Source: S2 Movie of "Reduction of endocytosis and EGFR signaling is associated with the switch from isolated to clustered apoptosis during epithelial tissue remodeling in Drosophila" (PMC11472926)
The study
The authors film the abdominal epidermis of living Drosophila pupae during metamorphosis, when larval epidermal cells (LECs) die and are replaced by adult precursor cells, and test what endocytosis and EGFR/ERK signalling do in LEC removal.

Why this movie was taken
To follow ERK activity in and around dying LECs when EGFR or endocytosis is inhibited. Top row: EGFR RNAi. Bottom row: shiTS, a temperature-sensitive dominant-negative that blocks endocytosis (pupae shifted from 18 to 29°C). Both are driven by pnr-GAL4 and labelled "Early" (early phase). Left: merge; right: miniCic::mScarlet alone. Green: nls::CFP::Venus, LEC nuclei. Magenta: miniCic, an ERK reporter, nuclear when ERK activity is low and cytoplasmic when high. Yellow circles: cells the authors marked as apoptotic; yellow arrows: the primary apoptotic cell used for analysis. The authors score the end of apoptosis by nuclear breakdown. Clocks show hours after puparium formation: 20:00 to 23:00 (top), 30:00 to 33:00 (bottom); the later start allows for slower development at 18°C. Scale bar 25 µm.

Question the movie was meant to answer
In each condition, how does nuclear miniCic signal change over time in the marked cells and their neighbours, and when and where do nuclei break down?

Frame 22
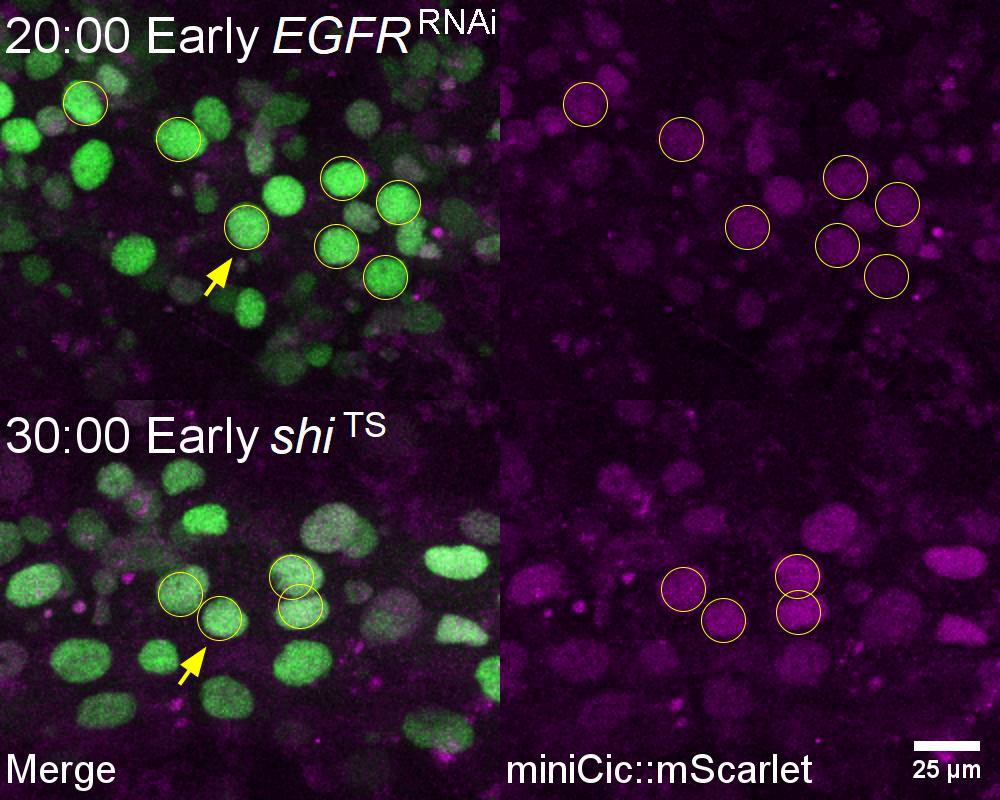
Larval epidermal cells (LECs) are large polyploid cells that tile the pupal abdomen, then die by apoptosis and leave the sheet as adult histoblasts replace them. In other epithelia, dying cells can trigger ERK pulses in their neighbours through EGFR, which often protect those neighbours for a while. Endocytosis could shape this signalling by internalising receptors and ligands, and could also help remodel membrane and junctions as a cell is removed. Here one row depletes EGFR, and the other blocks dynamin-dependent vesicle scission. miniCic reports the outcome: active ERK phosphorylates it and drives it out of the nucleus, while low ERK lets it accumulate there.

At the start, all the marked LECs, seven with EGFR RNAi and four with shiTS, still have intact, smooth-edged nuclei that retain the nuclear marker, so none has reached nuclear breakdown. Several sit close together, so the deaths to come may be clustered. miniCic is visible in many nuclei, faintly in the EGFR RNAi cells and more strongly in several shiTS cells, consistent with ERK not being fully active. Because reporter expression and focus may differ between pupae, the change within each nucleus will be more informative than this difference.

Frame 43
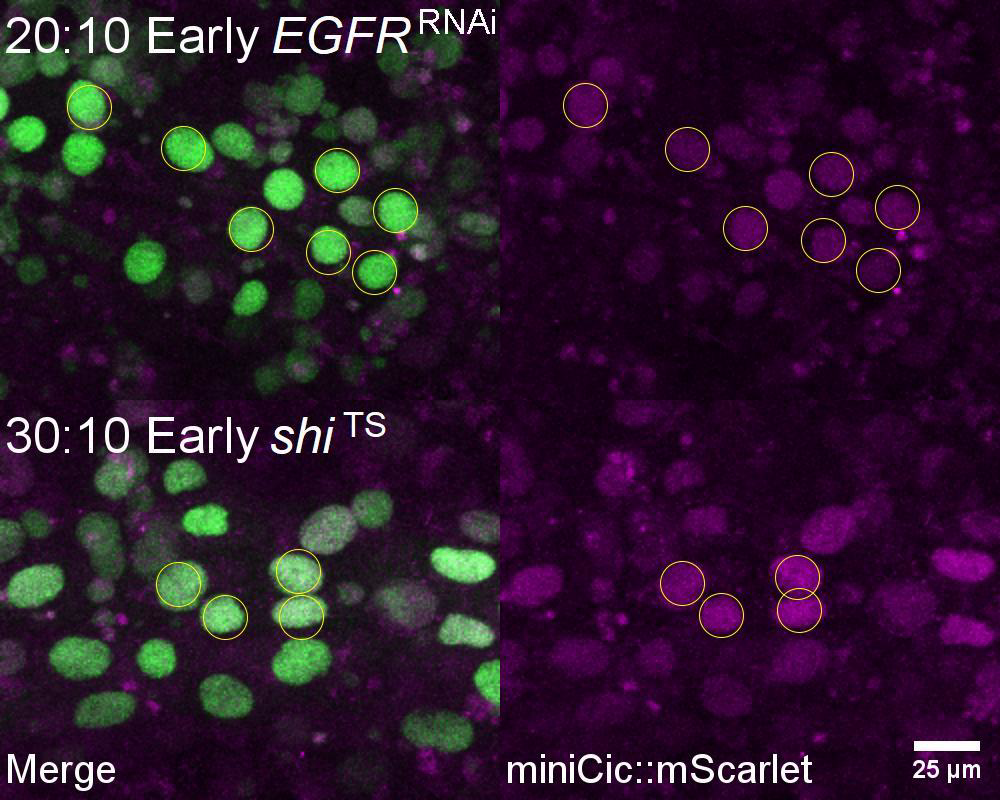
No marked LEC has entered nuclear breakdown in these ten minutes. All seven EGFR RNAi nuclei and all four shiTS nuclei still hold nls::CFP::Venus inside a continuous boundary, so their envelopes still work as import barriers. miniCic stays faintly nuclear with EGFR RNAi and more strongly nuclear in the marked shiTS cells. The shiTS pair looks marginally brighter, but not by more than frame-to-frame variation, so no ERK pulse or clear fall in ERK activity can be read in the marked cells or their neighbours yet.

The EGFR RNAi nuclei do shift by several micrometres and not all in the same direction: the primary cell and the nearest of the clustered nuclei move slightly closer together. The shiTS nuclei move less. Without a membrane label, this could be nuclei moving within their cells, cells being pulled, or whole-tissue movement. It isn't evidence of extrusion.

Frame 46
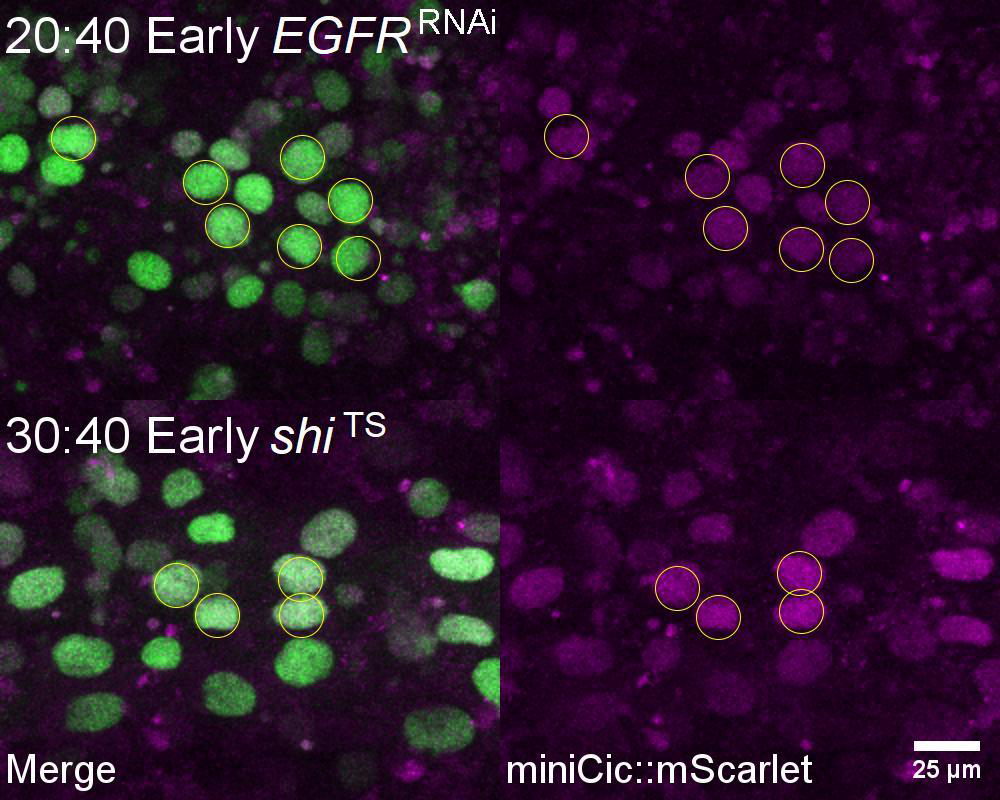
The EGFR RNAi LECs are being drawn together before any marked nucleus breaks down. Two neighbouring marked nuclei close from about 40 to 20 µm apart, mostly by 20:30, while those farther across the cluster also approach them and carry an unmarked nucleus between them along. The outlying marked cell becomes farther from its nearest marked neighbour, because that neighbour moves into the cluster, and unmarked nuclei to one side move only about 4 µm. This rules out simple drift of the whole field and points to local deformation. Contraction of cells in the cluster is one likely cause, as LECs are known to constrict apically, but they also crawl on lamellipodia while they do so (PMC3314956). Without membrane or caspase labels, these cannot be separated from nuclear sliding.

The shiTS nuclei stay almost in place. All eleven marked nuclei still retain nls::CFP::Venus. miniCic stays nuclear and begins to climb in some of them while Venus holds steady, most clearly in the marked shiTS nucleus farthest from the pair (about a quarter since 30:00) and slightly in the primary EGFR RNAi cell. ERK activity in these cells is therefore low or falling, and the EGFR RNAi cluster draws together without a visible ERK pulse.

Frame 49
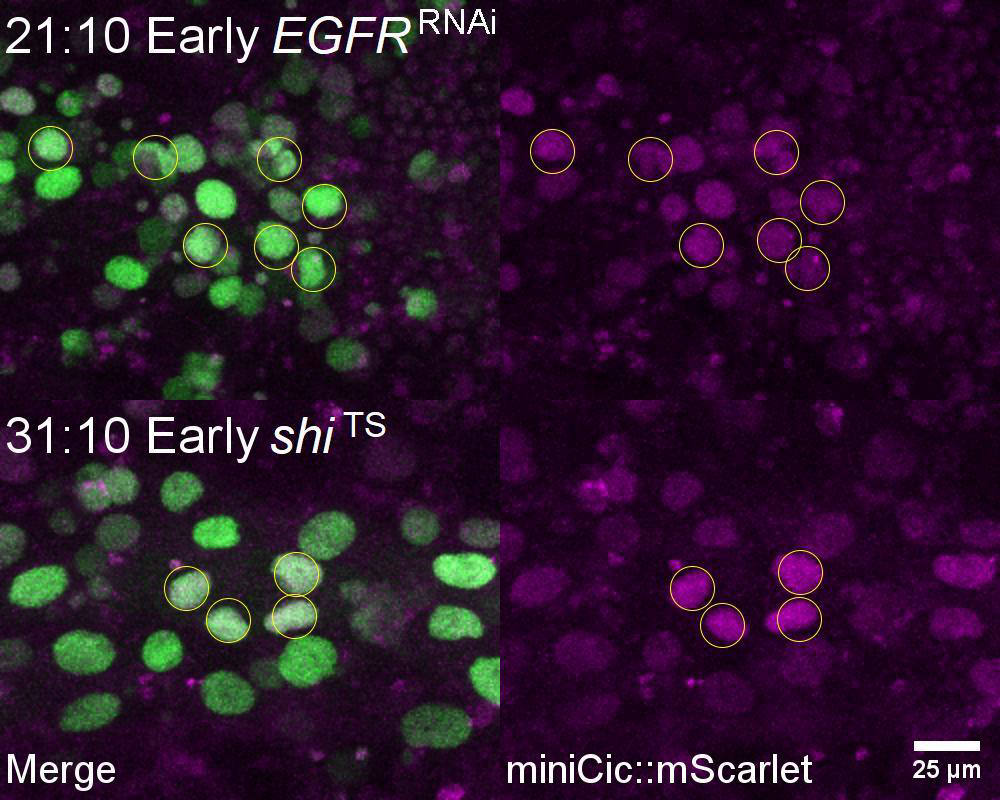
Two EGFR RNAi LECs on the same side of the cluster seem to be starting nuclear breakdown within about 20 minutes of each other. One dims and becomes mottled from 20:50 and is split into lobes by 21:10; the other, flattened at 21:00, is now dim with a bright crescent. Caspase cutting of lamina and cytoskeleton could cause this, though indentation by a neighbour or haemocyte is possible. The second nucleus has also moved back to nearly 40 µm from the primary cell it had approached, so the drawing together was partly reversible and is weaker evidence for sustained constriction. The primary cell still looks smooth, but its miniCic is now over 40% above its 20:00 level with Venus unchanged, so its ERK activity is probably falling before its nucleus fails. Unmarked nuclei beside these cells keep or gain miniCic, so no ERK pulse is visible around them.

None of the shiTS nuclei breaks down, but the marked ones become indented and the lower of the pair flattens. Their miniCic has risen by about 20 to 45% since 30:00 with little change in Venus, again suggesting falling ERK activity. Their neighbours do the opposite: the large LEC nucleus touching the pair has lost about 40% of its miniCic, and several others, some over 50 µm away, about a quarter. Venus in the same nuclei is steady, so loss of focus is unlikely; ERK activity is probably rising moderately around the dying group.

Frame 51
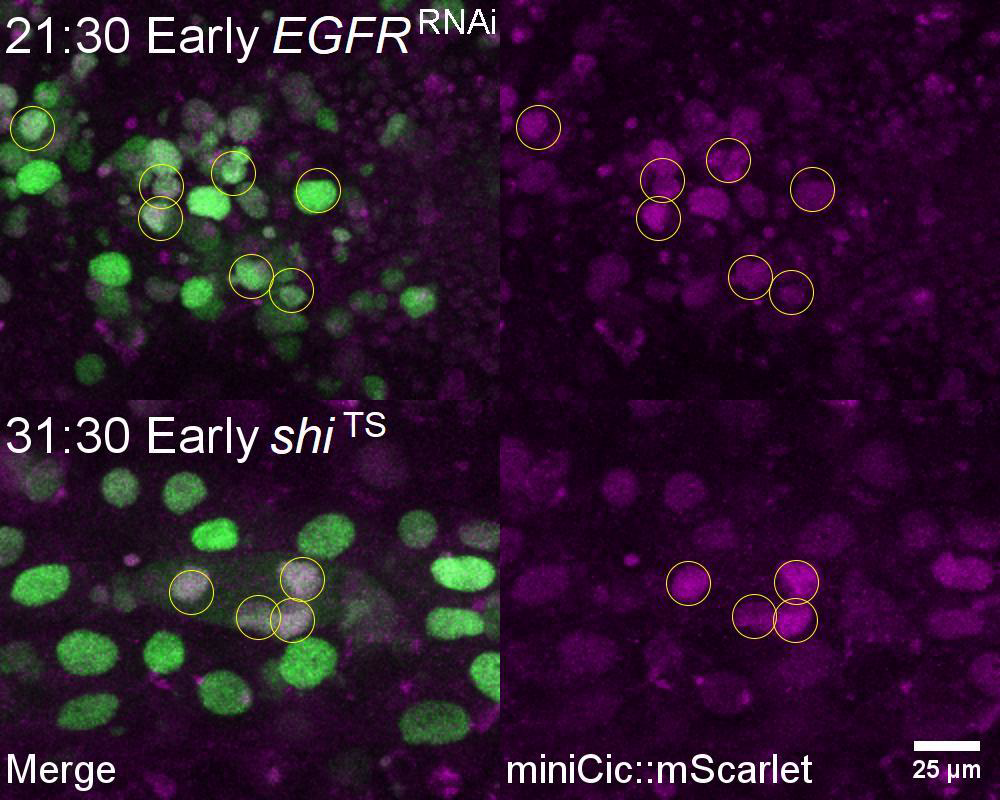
The nuclear envelopes of the dying shiTS LECs are probably losing their barrier function before the nuclei fragment. From 31:20, nls::CFP::Venus fades in all four marked nuclei while a spindle-shaped haze builds up around them, as expected if caspase damage to the pores and lamina makes the envelope leaky (PMC7184752). The haze shows no divisions, so whether the nuclei share cytoplasm or lie in adjacent leaking cells is unresolved. One nucleus slides about 12 µm toward the pair and dims; the others retain strong miniCic, perhaps through binding inside. Leakage makes the miniCic-to-Venus ratio unreliable from now on, but the rise in miniCic itself came before it. Neighbouring shiTS LECs are near their lowest miniCic: the one touching the pair is about half its starting level and several others are about 30 to 40% down, with Venus steady. Their cytoplasm does not brighten visibly, so this looks like a moderate ERK rise, with export incomplete.

The EGFR RNAi cluster enters a similar leaky phase unevenly. The two indented nuclei remain lobed rather than gone. The primary nucleus becomes notched at 21:20 and loses about a fifth of its Venus while its miniCic reaches about 1.7 times its starting level; another shrinks and fades, and the one nearest the histoblasts remains bright and smooth. Marked nuclei move up to 20 µm past nearly stationary unmarked ones, favouring forces within or between the dying cells. Their neighbours show no miniCic loss, so no ERK pulse is evident in this row. A field of small, closely packed, Venus-poor nuclei, probably histoblasts, is now clear beside the cluster.

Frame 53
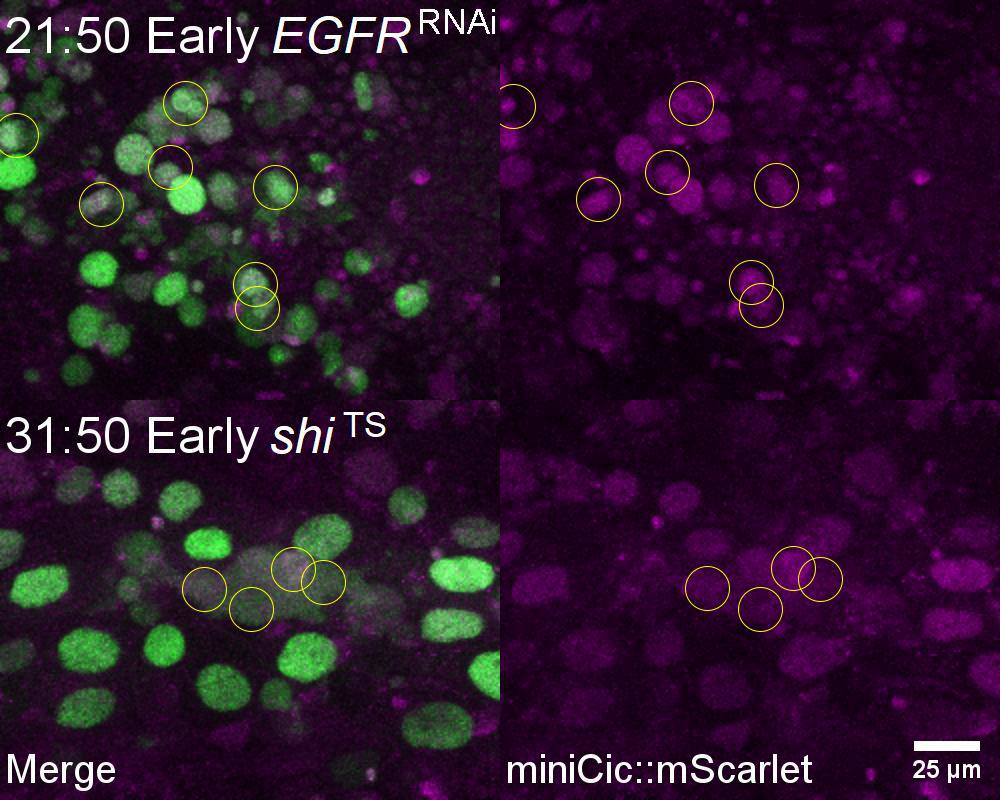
The dying shiTS LECs pass abruptly from leaky nuclei to nuclear breakdown. All four marked nuclei still hold miniCic at 31:40, but by 31:50 three have lost their outlines and only one remains, dimly. This near-simultaneous loss probably reflects lamina and envelope collapse, so the miniCic loss in these cells is not an ERK pulse, though sinking below the focal plane could contribute. The elongated haze also withdraws toward the last nucleus, consistent with cytoplasm contracting or leaving the imaged layer; if so, blocking endocytosis has not stopped cell shrinkage. Several unmarked neighbours still carry less nuclear miniCic than at 30:00, with steady Venus, so the moderate ERK rise around the group spans the moment of collapse; the LEC touching the group has begun to regain its miniCic.

The EGFR RNAi LECs break down less synchronously. The marked nucleus that was smooth and bright at 21:30 loses about a third of its nls::CFP::Venus by 21:40. Its miniCic falls too at first, so either its envelope has failed or it has partly left the focal plane. Another, still in two rounded lobes, shifts about 20 µm between 21:40 and 21:50, while the primary nucleus flattens into a small, miniCic-rich remnant. Intact neighbours again show no obvious miniCic export.

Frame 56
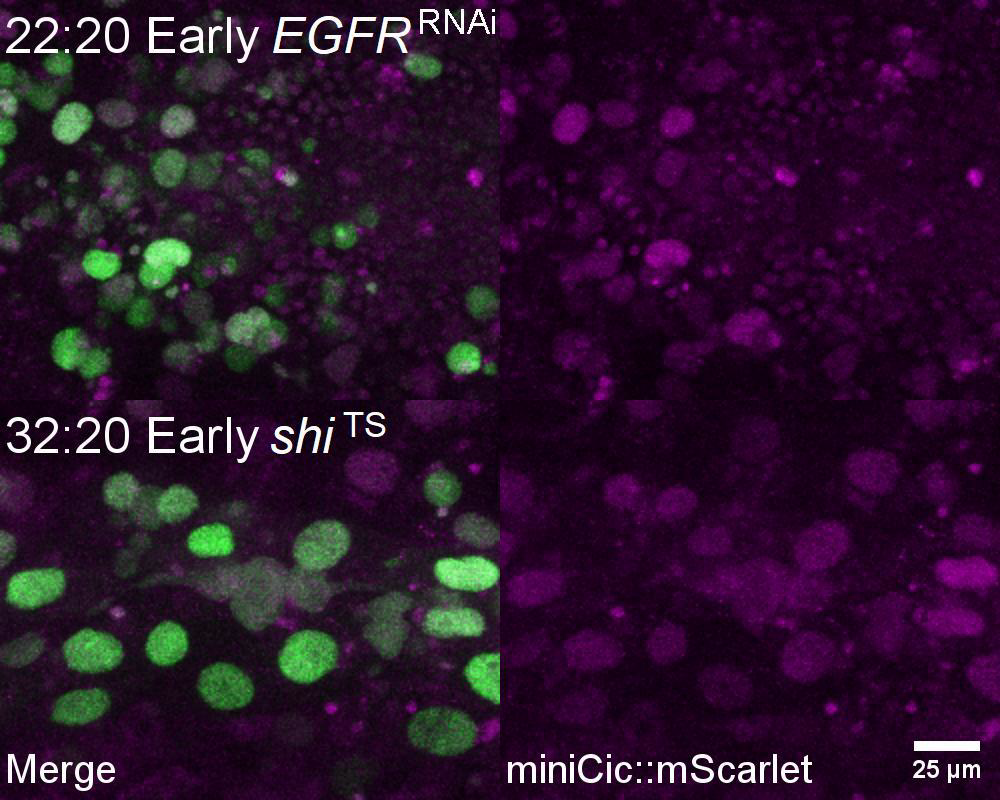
The marked LECs pass from nuclear breakdown to disposal of their remains. In shiTS, no marked nucleus is left by 32:00, and Venus and miniCic mix through one smooth mass, as expected once the nuclear barriers are gone. The mass then shrinks from about 75 to 40 µm, leaving thin tails, probably cortical contraction against remaining attachments, so reduced endocytosis hasn't prevented shrinkage. Its later lobes could be separate cells or blebs. A rounded body beside it moves about 13 µm away, perhaps a detached fragment or a haemocyte carrying debris.

The EGFR RNAi remains are smaller clumps, including miniCic-rich lobes near the lower marked pair. Two intact LEC nuclei flanking the deaths separate from about 25 to 60 µm, perhaps through recoil, their own crawling or displacement by other cells. The small, evenly spaced, Venus-poor nuclei already seen beside the cluster, probably histoblasts, now also lie among the remains, though refocusing could reveal some of them.

EGFR RNAi neighbours keep miniCic nuclear, some more brightly, so no ERK pulse follows these deaths. Several shiTS neighbours still sit below their starting miniCic, so their moderate ERK rise has not yet ended.

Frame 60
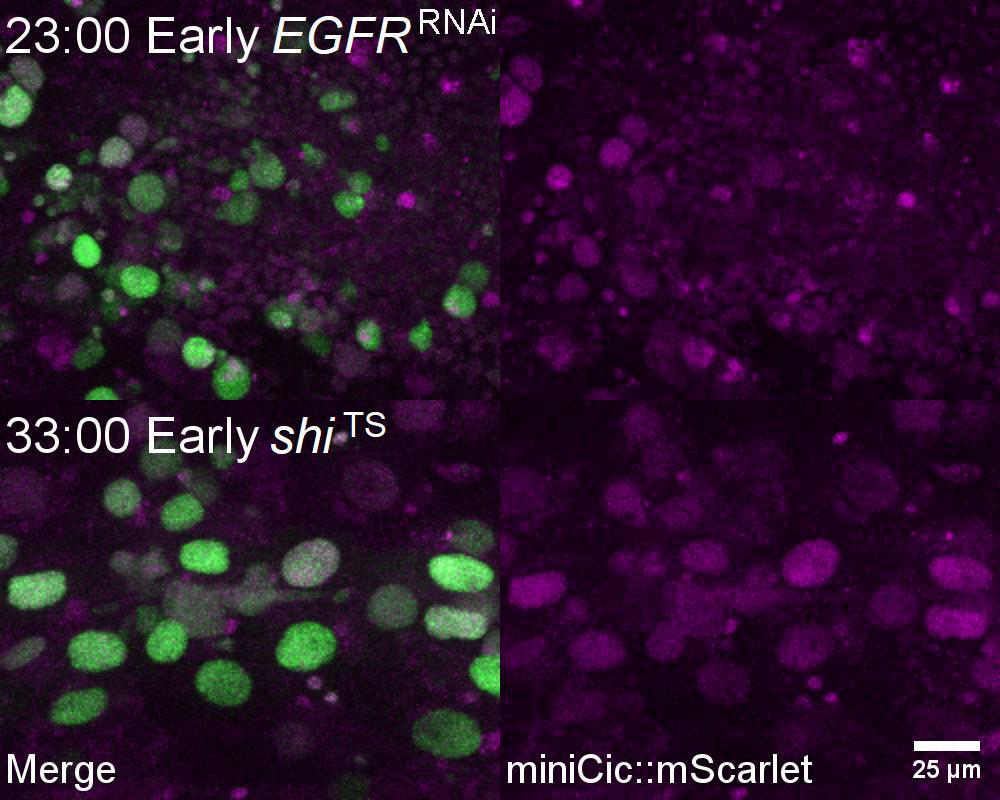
The EGFR RNAi epidermis continues turning over, while the shiTS remnant is not yet cleared. Small, miniCic-positive histoblast-like nuclei persist across many time points as a regular field, making refocusing an unlikely explanation. The larger LEC nuclei bordering this field shift by up to about 25 µm away from it, consistent with displacement by advancing histoblasts, although contraction or crawling by the remaining LECs could also move them. Two overlapping nuclei are reduced to one compact nucleus by 22:30; whether the other broke down or left the plane is unclear.

The shiTS remnant is still present at 33:00, over an hour after nuclear breakdown. It slides about 25 µm along the tissue, trailing a tail, so cells can shrink with dynamin inhibited while their remains linger. Most of the shiTS neighbours that had dimmed now regain nuclear miniCic with fairly steady Venus. The LEC touching the remnant recovers most strongly from 32:30 and ends about a quarter above its starting level. ERK activity is therefore probably falling back after the moderate rise around these deaths. Because marked cells also gained miniCic before breakdown, the overshoot in this one LEC could instead mean that it is dying next. Intact EGFR RNAi neighbours show no clear miniCic export.

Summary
Larval epidermal cells (LECs) die by apoptosis as histoblasts replace them, and miniCic accumulates in nuclei where ERK activity is low. All marked nuclei were intact at 20:00 (EGFR RNAi) and 30:00 (shiTS).

With EGFR RNAi, several marked nuclei drew together by 20:40, partly reversibly. One became mottled from 20:50 and two were indented by 21:10. The primary nucleus gained miniCic before losing Venus, and breakdown was staggered through about 21:50. Small remnants followed. Probable histoblast nuclei, visible beside the cluster by 21:20, lay among displaced LEC nuclei at 23:00.

With shiTS, miniCic rose by about 20 to 45% in marked nuclei by 31:10. From 31:20 Venus faded from them into a spindle-shaped haze, probably because the nuclear barrier was failing. Three nuclei lost their outlines between 31:40 and 31:50, and the last was gone by 32:00. The remaining mass shrank but was still present at 33:00. Cells with inhibited endocytosis can therefore still break down their nuclei and shrink. Slow clearance is not shown to be caused by shiTS: in the authors' late-phase control (S1 Movie), debris also lasted to the end of filming, about 50 minutes.

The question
Marked nuclei in both rows kept miniCic, and most gained it before breakdown, starting before Venus leaked, so ERK activity was low or falling in the dying cells. Their later miniCic loss coincides with nuclear collapse and does not report an ERK pulse. Neighbours differ between rows. With EGFR RNAi they kept or gained miniCic, so no pulse was seen. With shiTS most trackable neighbours lost about 15 to 50% of nuclear miniCic, lowest around 31:10–32:10, with steady Venus, and most recovered by 33:00: a weak, transient ERK rise. In the early control of S1 Movie, seven well-tracked neighbours lost about 55 to 80%, with visibly brighter cytoplasm, and most recovered. The pulse is thus undetected with EGFR RNAi and reduced, not clearly absent, with shiTS. This is one field per condition, with different pupal ages and temperatures. Breakdown occurred within the cluster around 21:10–21:50 with EGFR RNAi, and nearly together at 31:40–32:00 with shiTS.

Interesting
1. The shiTS neighbours keep a weak ERK rise. Partial dynamin block, or ligand signalling from the cell surface, could explain it. I am fairly sure of the dip, less sure that endocytosis sets its size. Comparing several shiTS and control pupae at 29°C, and shiTS with EGFR RNAi added, would test this.

2. The four shiTS nuclei collapse almost together inside one continuous haze. The late-phase control shows six marked nuclei doing much the same, so shiTS is not required. Neighbouring LECs could be fused, or dying on a shared cue or for want of a protective pulse. I am confident of the timing, but not of shared cytoplasm. A membrane marker and photoactivated cytoplasmic GFP would test for fusion.

3. Dying nuclei lose Venus before miniCic in most marked cells, and in the early control too, so the order is not an effect of either treatment. miniCic may be held by binding inside the nucleus, or leakage may be selective. I am fairly sure of the order but unsure of the cause. Photobleaching recovery of both reporters, alongside an inert nuclear protein and a caspase sensor, would separate these.

